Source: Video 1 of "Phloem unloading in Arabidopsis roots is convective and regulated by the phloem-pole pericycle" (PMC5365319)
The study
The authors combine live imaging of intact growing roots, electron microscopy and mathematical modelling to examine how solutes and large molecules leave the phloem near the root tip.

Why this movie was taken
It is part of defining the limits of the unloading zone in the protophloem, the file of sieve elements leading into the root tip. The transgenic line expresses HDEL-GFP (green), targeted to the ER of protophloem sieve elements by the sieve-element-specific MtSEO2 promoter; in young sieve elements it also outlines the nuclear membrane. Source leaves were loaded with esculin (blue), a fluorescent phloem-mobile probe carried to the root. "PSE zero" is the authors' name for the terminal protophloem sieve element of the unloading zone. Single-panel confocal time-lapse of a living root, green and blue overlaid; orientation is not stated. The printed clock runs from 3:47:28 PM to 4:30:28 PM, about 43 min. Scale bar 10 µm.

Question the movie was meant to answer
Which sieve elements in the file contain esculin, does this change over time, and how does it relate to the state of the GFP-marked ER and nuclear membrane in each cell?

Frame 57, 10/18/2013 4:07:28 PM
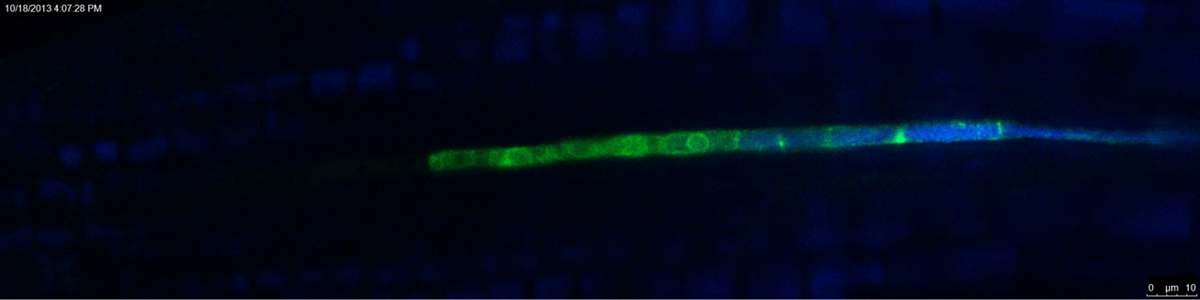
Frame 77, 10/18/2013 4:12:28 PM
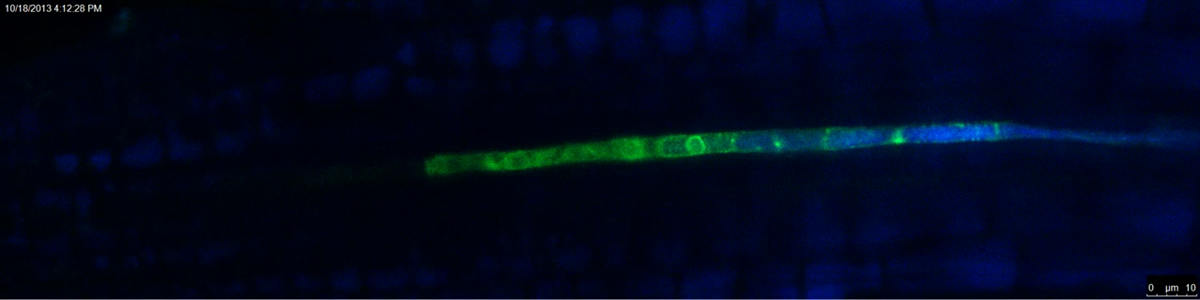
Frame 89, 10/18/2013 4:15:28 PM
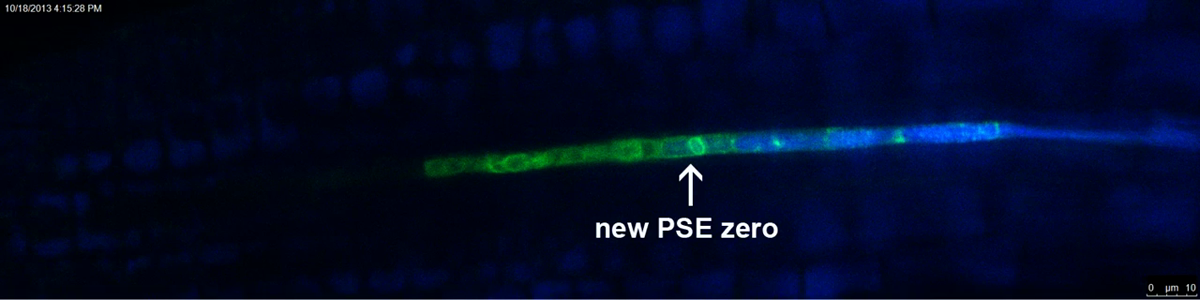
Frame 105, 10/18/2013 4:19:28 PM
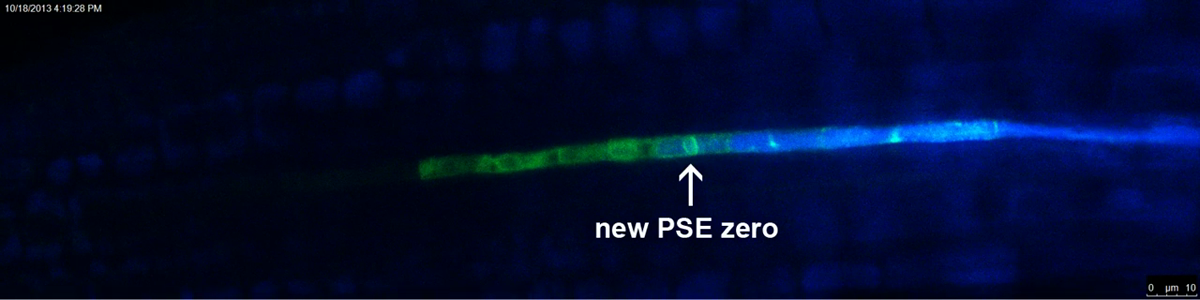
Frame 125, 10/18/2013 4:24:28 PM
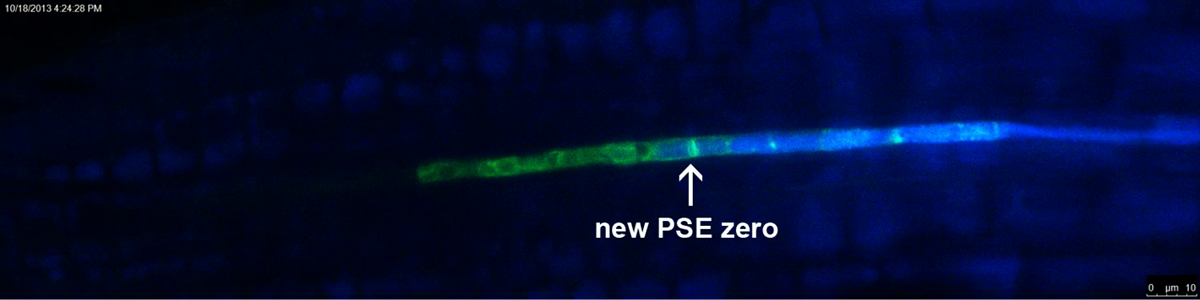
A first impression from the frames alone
Esculin fills a sieve element that still has a nuclear envelope. Seen: the cell with a complete HDEL-GFP ring holds faint esculin at 4:07, is clearly filled by about 4:19, and is nearly as bright as its neighbour by 4:30, while an envelope structure is still present. Established: enucleation and cytoplasmic clearing are usually described together with the start of conduction. Inference: at this junction, connection to the stream comes before complete nuclear loss, so the operational end of the unloading zone need not coincide with enucleation. Saturation of the older cells makes the late ratio unreliable, and optical bleed could contribute.

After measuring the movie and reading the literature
Sap tracer enters before the nucleus is gone
In one young sugar-transport cell of one root, a phloem tracer accumulates while the outline of the nucleus is still visible and collapsing, as the source paper already states; the measurements add that some tracer-coloured light is in the cell before the nucleus visibly changes and that most of the later brightening is shared with the neighbouring cell.

What cannot be tested comes first. There is no bleaching, z-stack, chromatin marker or end-wall section for this cell, so neither the entry route nor a working nucleus can be shown. The case is one handover in one root.

Protophloem sieve elements lose their nucleus and open their end walls when they join the sap stream. The first reader saw esculin in a cell that still had a GFP-marked nuclear envelope and inferred that connection precedes complete nuclear loss.

The observation holds for that cell. It is bluer than the next tipward cell in 48 of 48 images. GFP bleed-through does not explain this: tipward cells with equal or brighter green have about half the blue, and the channels were scanned sequentially. In-plane blur does not either: spill past a wall fades within about 2 µm, while the signal is nearly flat along the cell. Meanwhile the nuclear ring shrinks from 4.8 to 2.2 µm along the axis and remains as a disc.

Several measurements weaken the story. Most of the apparent filling is shared: the older neighbour brightens about 2.5-fold and background more than doubles. The cell's share of its neighbour's signal rises unevenly: 0.26 (3:47), 0.35 (4:07-4:10), 0.44 (4:11-4:13), 0.40, 0.50, 0.62, then 0.50. A control ratio between two older cells drifts by about 0.1 before clipping, and the final ratio is spoiled by clipping. The best evidence for changed access is the step near 4:11, at matched neighbour brightness, when the ring begins to shrink; a small focus shift could contribute.

The source paper already gives the conclusion: esculin enters once the nuclear membrane starts to degenerate, and remnants persist in newly incorporated cells. Figure 1C-E shows these frames. Figures 2, 4, 5 and 8 add nothing on this timing. So 'before complete nuclear loss' is the authors' own statement.

What is left is small: in 9 of 9 images with a still-round ring, this one cell already has faint esculin-channel signal, which sits awkwardly with the text's statement that such cells exclude the dye. A leak through plasmodesmata, early pore opening and light from outside the plane all remain possible. Videos 2 and 4 cannot test it. Reviews place pore opening around or just after enucleation, and nucleate phloem-conducting cells are known in parasitic haustoria. I score it as real, already in the paper, with a modest quantitative footnote.

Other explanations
1. GFP bleed-through, about 2%: against it, equal green in tipward cells gives half the blue, and GFP and esculin were scanned sequentially.
2. Out-of-focus light as the main source, about 10%: in-plane spill dies within about 2 µm, and N is bounded by its own walls. Light from cells directly above or below the single plane is not excluded.
3. File-wide brightening with no change in N's access, about 20%: explains most of the absolute rise, and the O/older control drifts by about 0.1 too. Against: N/O rises at matched O in 5 of 5 against 7 of 7 images, and later N/O averages exceed early ones before heavy clipping, despite dips.
4. Slow symplastic leak through plasmodesmata before pore opening, about 30% as the account of the early faint phase: fits N/O 0.26-0.35 under a round ring; untested.
5. Dense cytoplasm limiting accessible volume, so N/O stays below 1 even when connected: plausible, untested; O is also only about 0.6 of the next older cell.

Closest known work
Nearest: PMC5365319 (opened, source). Same movie and same conclusion: filling accompanies nuclear degeneration and membrane remnants persist. It differs only in stating that cells with fully intact nuclear membranes exclude esculin. Left as new: per-cell numbers and a possible faint early signal in one cell.
PMC6409547 (opened), review: pore opening 'around the time of enucleation' or 'right after enucleation is completed'; nac45/86 still forms sieve plates, suggesting separate control.
PMC5762813 (opened), review: cells join the unloading zone immediately after losing the nucleus.
PMC10489895 (opened), review: nuclear membrane disorganises and nucleus shrinks; no tracer timing.
PMC5750636 (opened): parasitic-plant haustorial cells conduct phloem GFP while about 62% hold nuclei; different organ, stable rather than transient.
Furuta et al. 2014 seen only as cited in these; not opened.

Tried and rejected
Rejected as main causes: GFP bleed-through and in-plane blur. Rejected as evidence: the late 'nearly as bright as its neighbour' comparison (clipped); a smooth monotonic rise in N/O (it dips); frames 1-56 as a time series (one still); Videos 2 and 4 as replicates (no esculin or envelope marker). The O/older control fails after about 30 min because the older cell clips. Videos 3 and 5 were not opened: legends describe free GFP and serial EM. Eight searches found no separate time-lapse of tracer entry against envelope loss; this covers only the open literature.

